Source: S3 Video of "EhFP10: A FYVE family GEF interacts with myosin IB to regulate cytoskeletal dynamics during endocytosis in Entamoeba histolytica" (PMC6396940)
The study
The authors look for binding partners of the SH3 domain of myosin IB in the parasitic amoeba E. histolytica, and study EhFP10, a protein with RhoGEF and FYVE domains, in relation to actin and the uptake of fluid and cells.

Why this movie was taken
To follow EhFP10 in living cells in labelled fluid. Trophozoites (strain HM1:IMSS) express EhFP10 tagged with GFP at its N-terminus (green). TRITC-dextran was added to the medium, so the medium is red; it reports fluid, including any taken into cells. Single panel, live confocal imaging at 37°C, one frame every 0.5 s, printed clock 0 to 15.5 s. Scale bar 10 µm.

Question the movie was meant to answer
Where is GFP-EhFP10 in the cell over time, and how does its distribution relate to any uptake of the red medium?

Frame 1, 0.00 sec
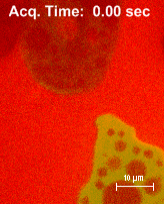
Entamoeba histolytica trophozoites feed by engulfing cells and by drinking fluid. In pinocytosis, actin pushes the surface membrane into folds or cups that close around medium and pinch off as vacuoles. EhFP10 has domains suited to such a site: a RhoGEF domain, which in related proteins activates Rho-family GTPases that control actin, and a FYVE domain. Many FYVE domains bind the endosomal lipid PI3P, but that cannot be assumed here: the related EhFP4 binds phosphoinositides through its C-terminus instead (PMC6563779). The experiment asks whether GFP-EhFP10 gathers where TRITC-dextran medium is being enclosed, and whether it stays once a vacuole seals.

At the start, the strongly expressing amoeba fills its cytosol with GFP-EhFP10, and many round vacuoles, from about 1 µm to roughly 10 µm, exclude it. Most of this cytosol is at the ceiling of the displayed GFP range, so a coat or cortical enrichment could be present and not show. Its vacuoles hold no more dextran signal than its cytosol, so they show no earlier uptake. It extends a blunt projection with a shallow dent on its flank just behind the tip, possibly an early cup or simply a ruffled edge. The neighbour expresses little GFP, mostly visible as a faint rim. It already holds a dextran-brighter body about 4 µm across without a distinct GFP coat, probably fluid it drank earlier.

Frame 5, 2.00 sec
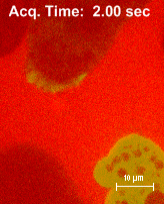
The low-expressing amoeba gathers GFP-EhFP10 at one end of its cortex. The faint rim first brightens in a local patch, then spreads within 2 s into a crescent up to about 2 µm thick, brightest at its two corners. Because this end hardly advances and the rest of the cell stays dim, the protein is probably being recruited from the cytosol, perhaps where actin is remodelling the cortex before a fold or cup forms. An organelle-free cap of cytoplasm could look similar, and no medium is visibly enclosed here.

The strongly expressing amoeba pulls in or reshapes its projection, which becomes a rounded front with a side lobe set off by a notch. The earlier dent smooths away without leaving a dextran-bright vacuole, so a passing ruffle now seems likelier than a cup. Its GFP still fills the cytosol at the ceiling of the display, so recruitment to its cortex or vacuoles cannot be judged. The abrupt rearrangement of its vacuoles, as a GFP-negative cell enters the section, suggests movement through the focal plane as well as cytoplasmic flow.

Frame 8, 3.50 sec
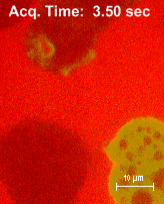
The low-expressing amoeba now appears to drink. Within about a second, one bright corner of its cortical crescent reorganizes into a GFP-EhFP10 ring around a pocket roughly 2 to 4 µm across, where dextran is clearly brighter than in the surrounding cytoplasm, at about half to two thirds of the medium's level above it. The protein is thus on the wall of the forming compartment, probably while actin folds the membrane around fluid, and a simple organelle-free cap is now less likely. Whether the pocket has sealed is uncertain: a cup still open above or below this section would look the same.

The cortex next to the ring loses GFP, so the crescent breaks up. Its remaining arm spans two bright, slightly protruding corners with a shallow concave edge between them, perhaps the lips of a second cup. All cells shift together at the end, so this is not retraction. The strongly expressing amoeba sharpens its side lobe into a point, but its GFP remains too bright for any cortical or vacuolar enrichment to show.

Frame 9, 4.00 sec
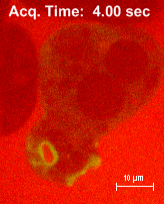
The low-expressing amoeba consolidates its fluid pocket. GFP-EhFP10 now forms a continuous, sharp ring around an oval lumen of about 2.5 by 5 µm, where dextran rises to roughly three quarters of the medium's level above the cytoplasm. This makes real enclosure of fluid more convincing, and the protein sits along the whole wall rather than only at a rim. The compartment looks closed in this section, but it could still open to the medium above or below. The field was recentred on this cell, and a small focus change could add to the apparent sharpening.

The second site also strengthens: its two corners thicken into GFP-rich lips about 9 µm apart, joined by a thin, concave band of labelled cortex, as expected if actin is raising the rim of a new cup. The enrichment is local, because the cell body, now in view, holds only faint GFP around large, dextran-poor spaces that lack a coat. These are probably vacuoles, so older compartments seem not to carry EhFP10.

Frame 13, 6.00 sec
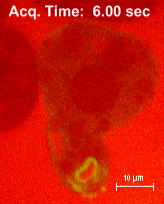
The low-expressing amoeba completes a second cup while its first compartment sheds its EhFP10 coat. The two GFP-rich lips lengthen and curve toward each other as the labelled bed between them deepens. Between 5.5 and 6 s they meet around medium, leaving a GFP-EhFP10 ring about 8 µm long with a dextran-bright lumen. This confirms the earlier guess that the protruding corners were cup lips, and shows the protein lining the cup from base to rim before closure. Actin probably drives the lips, though it is not labelled here, and an opening outside this section remains possible.

The first ring loses GFP from its cortex-facing side first by 5 s, keeps a last patch toward the cell interior at 5.5 s, and is bare by 6 s. Its fluid stays equally dextran-bright and fills a larger area of the section, about 19 instead of 12 to 14 µm², so loss of focus is unlikely to explain the bare wall. EhFP10 thus leaves within about 2.5 s of the ring appearing. Actin loss need not be the cause, because in this species an F-actin envelope reportedly stays on new macropinosomes for up to about a minute (PMC11560011).

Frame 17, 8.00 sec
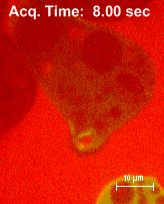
The low-expressing amoeba strips EhFP10 from its second compartment while drawing in the end that made it. The GFP-rich cortex outside the ring disperses within half a second of the lips meeting. The ring is weaker from the start on its cortex-facing side, where the lips met, and leaves a strong arc toward the cell interior at 7.5 s and weaker fragments at 8 s. This resembles the order at the first ring, but here part of the asymmetry was already present at closure. A haze of GFP beneath the tip may include released protein. The dextran-bright lumen keeps a nearly constant section of about 13 µm² while it shortens slightly, from about 6 to 5 µm, so coat loss begins without visible loss of fluid.

Between 7 and 8 s the tip withdraws about 10 µm, probably by cortical contraction, although tilting out of focus may contribute. The first compartment's uncoated, dextran-bright patch shifts inward and leaves view by 7.5 s. Another uncoated one, about 4 to 5 µm across and faintly visible since about 4 s, becomes distinct in the cell body at 7 to 7.5 s. Its origin is unseen, but it supports the idea that EhFP10 marks only the early stage of uptake.

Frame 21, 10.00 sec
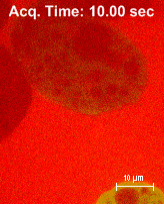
The low-expressing amoeba dismantles its uptake site and rounds up. By 8.5 s the last GFP-EhFP10 arc on the second compartment has weakened while the lumen is still dextran-bright, so coat loss begins before the fluid disappears. At 9 s the compartment is gone from this section. It probably moved inward or out of focus, but collapse or reopening to the medium cannot be excluded, so delivery of this fluid into the cell is not proven.

The tip flattens into the cell outline, withdrawing about 8 µm relative to the large vacuole, probably through cortical contraction or tilting. A thin GFP rim remains there at 9 s and fades to a faint patch by 10 s. With no new cup forming, EhFP10 has largely returned to a diffuse pool, as expected for reversible recruitment.

A small dextran-bright body beside the large vacuole, visible from 8.5 to 9.5 s, has no clear coat. Its origin is unseen, but it fits early-only labelling. The large vacuoles remain dextran-poor.

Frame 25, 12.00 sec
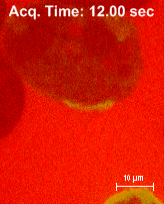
The low-expressing amoeba reopens its uptake site. After about a second with only a faint rim, GFP-EhFP10 returns to the cortex at the end that made the earlier cups: a thin arc about 8 µm long appears between 11 and 11.5 s, then widens by 12 s into a crescent about 13 µm long and up to 2 µm thick. This speed suits recruitment from the cytosol rather than new synthesis, and the faint cytosolic signal falls slightly over the same interval, although a change of section could do the same. The crescent bulges slightly and has brighter ends, like the one that preceded the earlier cups, so actin is probably remodelling this patch again. However, its outer edge is still convex and no medium is enclosed.

Dextran-bright patches without a clear coat reappear deeper in the cell, including an elongated body about 6 µm long at 10.5 s. They strengthen the case for early-only labelling, although their link to the earlier cups is unseen. Diffuse GFP also collects beside the large vacuole, well inside the flank cortex. It could be cytoplasm squeezed between vacuoles or part of another uptake site out of focus. Only the tip of the strongly expressing cell is in view, and its GFP is too bright to show local enrichment.

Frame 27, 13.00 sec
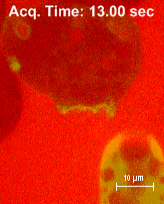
The low-expressing amoeba turns its renewed EhFP10 patch into folds and shows uptake at other sites too. The GFP-rich crescent loses its convex outline. One end briefly forms a loop about 3 µm wide, then protrudes as a lobe, and by 13 s two lips about 13 µm apart flank a thin, wavy labelled edge. This repeats the earlier cup sequence, probably through local actin assembly, but no medium is enclosed yet.

Deeper in the cell, the GFP beside the large vacuole resolves at 12.5 s into a faint ring around dextran-bright fluid and largely fades by 13 s. It was therefore probably a compartment's coat rather than squeezed cytoplasm. A similar ring, about 4 µm wide, sharpens near the opposite flank, and a compact GFP spot brightens on the cortex beside the GFP-negative cell, perhaps a new site or one entering focus.

The strongly expressing amoeba surges forward by about 13 µm in 1 s, or partly rises into focus. A rounded space several micrometres wide that lacks GFP lies just behind its front. Dextran there is as low as in the cell interior, so it is probably a vacuole pressed against the front, not a cup holding medium.

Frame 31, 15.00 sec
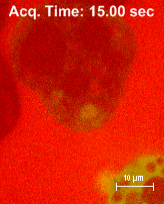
The low-expressing amoeba closes a third fluid-filled cup at its active end, and the new compartment then blurs within half a second. The GFP-rich lips lengthen and curve inward as the labelled bed deepens to about 6 µm by 14 s. By 14.5 s they have met, leaving a coated ring around dextran-bright fluid and a smaller fold beneath it, inside a rounded tip whose outer cortex is barely labelled. By 15 s the ring is a GFP haze. The dextran-bright area shrinks and dims with it, unlike the first compartment, whose fluid persisted as its coat left. Movement out of the section is therefore as likely as coat release. Repeated cups here suggest that local actin remodelling is rearmed within seconds.

An uncoated, dextran-bright body about 3 to 4 µm across stays in view from 13.5 s, supporting early-only labelling, though its origin is unseen. The coated ring at the opposite flank also fades, briefly leaving dextran-bright fluid. The cortical spot disappears by 13.5 s, so it remains unexplained.

The strongly expressing amoeba moves the vacuole away from its front, which fills with GFP-rich cytoplasm by 13.5 s. As its front withdraws, it pushes out a vacuole-free flank lobe within 0.5 s, possibly a pressure-driven bleb.

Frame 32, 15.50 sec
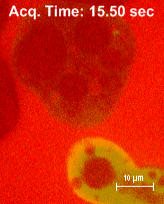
The strongly expressing amoeba drives its flank lobe forward, and cytoplasm carries vacuoles into it. The lobe's edge advances about 8 µm in 0.5 s, probably too fast for actin polymerization alone, which strengthens the idea of a pressure-driven bleb. E. histolytica is known to bleb (PMC10217974), although the blurred lobe may also have risen into focus. An 8 µm vacuole now fills its centre behind a narrower neck, so it is no longer vacuole-free. The rim's extra signal is mainly dextran, as expected where a sloping or fast-moving edge overlaps medium. GFP is at the display ceiling in both rim and cytosol, so EhFP10 recruitment there can be neither shown nor excluded.

The low-expressing amoeba loses its third fluid compartment from the section, leaving diffuse GFP-EhFP10 in a tip withdrawn by about 1.5 µm. The fluid may have moved inward, out of focus or back to the medium, so coat loss on this compartment is unproven. A GFP spot sharpens near the flank away from the GFP-negative cell, on the side where the ring beside the large vacuole was seen, perhaps a coat remnant or a new site. Overall, EhFP10 repeatedly marks forming cups and new compartments, and leaves the two that can be followed within seconds.

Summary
Amoebae drink by folding their cortex around medium, a process generally driven by actin, which is unlabelled here. In the low-expressing trophozoite, GFP-EhFP10 moves from a faint diffuse pool to one end of the cortex by 2 s. A coated pocket of dextran appears by 3 to 3.5 s and is sharply ringed at 4 s. Neighbouring GFP-rich lips then grow and meet between 5.5 and 6 s, while the first compartment becomes bare but keeps its fluid. The second loses its coat from about 7 to 8.5 s as the end withdraws, and both coat and fluid are out of the section by 9 s. After a lull, EhFP10 returns at 11 to 11.5 s. New lips form by 13 s and close by 14.5 s, and only diffuse GFP remains at 15.5 s. EhFP10 thus cycles reversibly through repeated cups, probably alongside local actin assembly. Uncoated, dextran-bright bodies are present in this cell from the start. The strongly expressing amoeba changes shape and pushes out a rapid lobe from 15 to 15.5 s, but its GFP is at the display ceiling, so it cannot report recruitment.

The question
The movie answers the location question clearly for one cell, and the uptake question partly. GFP-EhFP10 is diffuse at rest, gathers on cortex that becomes a cup, lines the cup from base to lips, surrounds the newly enclosed fluid, and leaves within about 2.5 s. The best evidence is 2 to 4 s (crescent to ring), 4 to 6 s (lips meeting; first coat lost while its fluid stays bright and widens in section), 6 to 8.5 s (second coat lost while fluid remains) and 11 to 14.5 s (a further cup). Large dextran-poor vacuoles of the low expresser stay uncoated. A single optical section cannot prove sealing or follow fluid inward. Localization also cannot show that EhFP10 drives uptake, and the strongly expressing cell shows no convincing cup.

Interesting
1. EhFP10 leaves new compartments in seconds, whereas F-actin reportedly stays on E. histolytica macropinosomes for up to about a minute (PMC5986921, PMC11560011). Its release may therefore follow a lipid or GTPase change at closure and not actin loss. The first ring loses its cortex-facing side first, but the second was already weaker there at closure. Confidence is moderate for early release and low for its cause and direction. Fast volumetric imaging with actin and phosphoinositide probes would test this.

2. The same end makes cups in bursts, with about 2 s of little cortical signal between them. This could reflect a persistent polarity site with a brief recovery period. Confidence is moderate for reuse and low for a recovery period, given one cell and possible focus changes. Longer recordings of many cells, with Rho-activity reporters and actin inhibitors, could separate these.

3. Recruitment is visible only in the low expresser. The simplest reason is that the other cell's GFP is at the display ceiling, hiding any coat or cortical enrichment. Excess protein might also suppress cups, or this cell may be migrating and not drinking. Confidence is high for the display limit and low for a biological effect. Lower detector gain on cells over a range of expression levels, with dextran uptake measured per cell and a cytosolic GFP control, would test it.

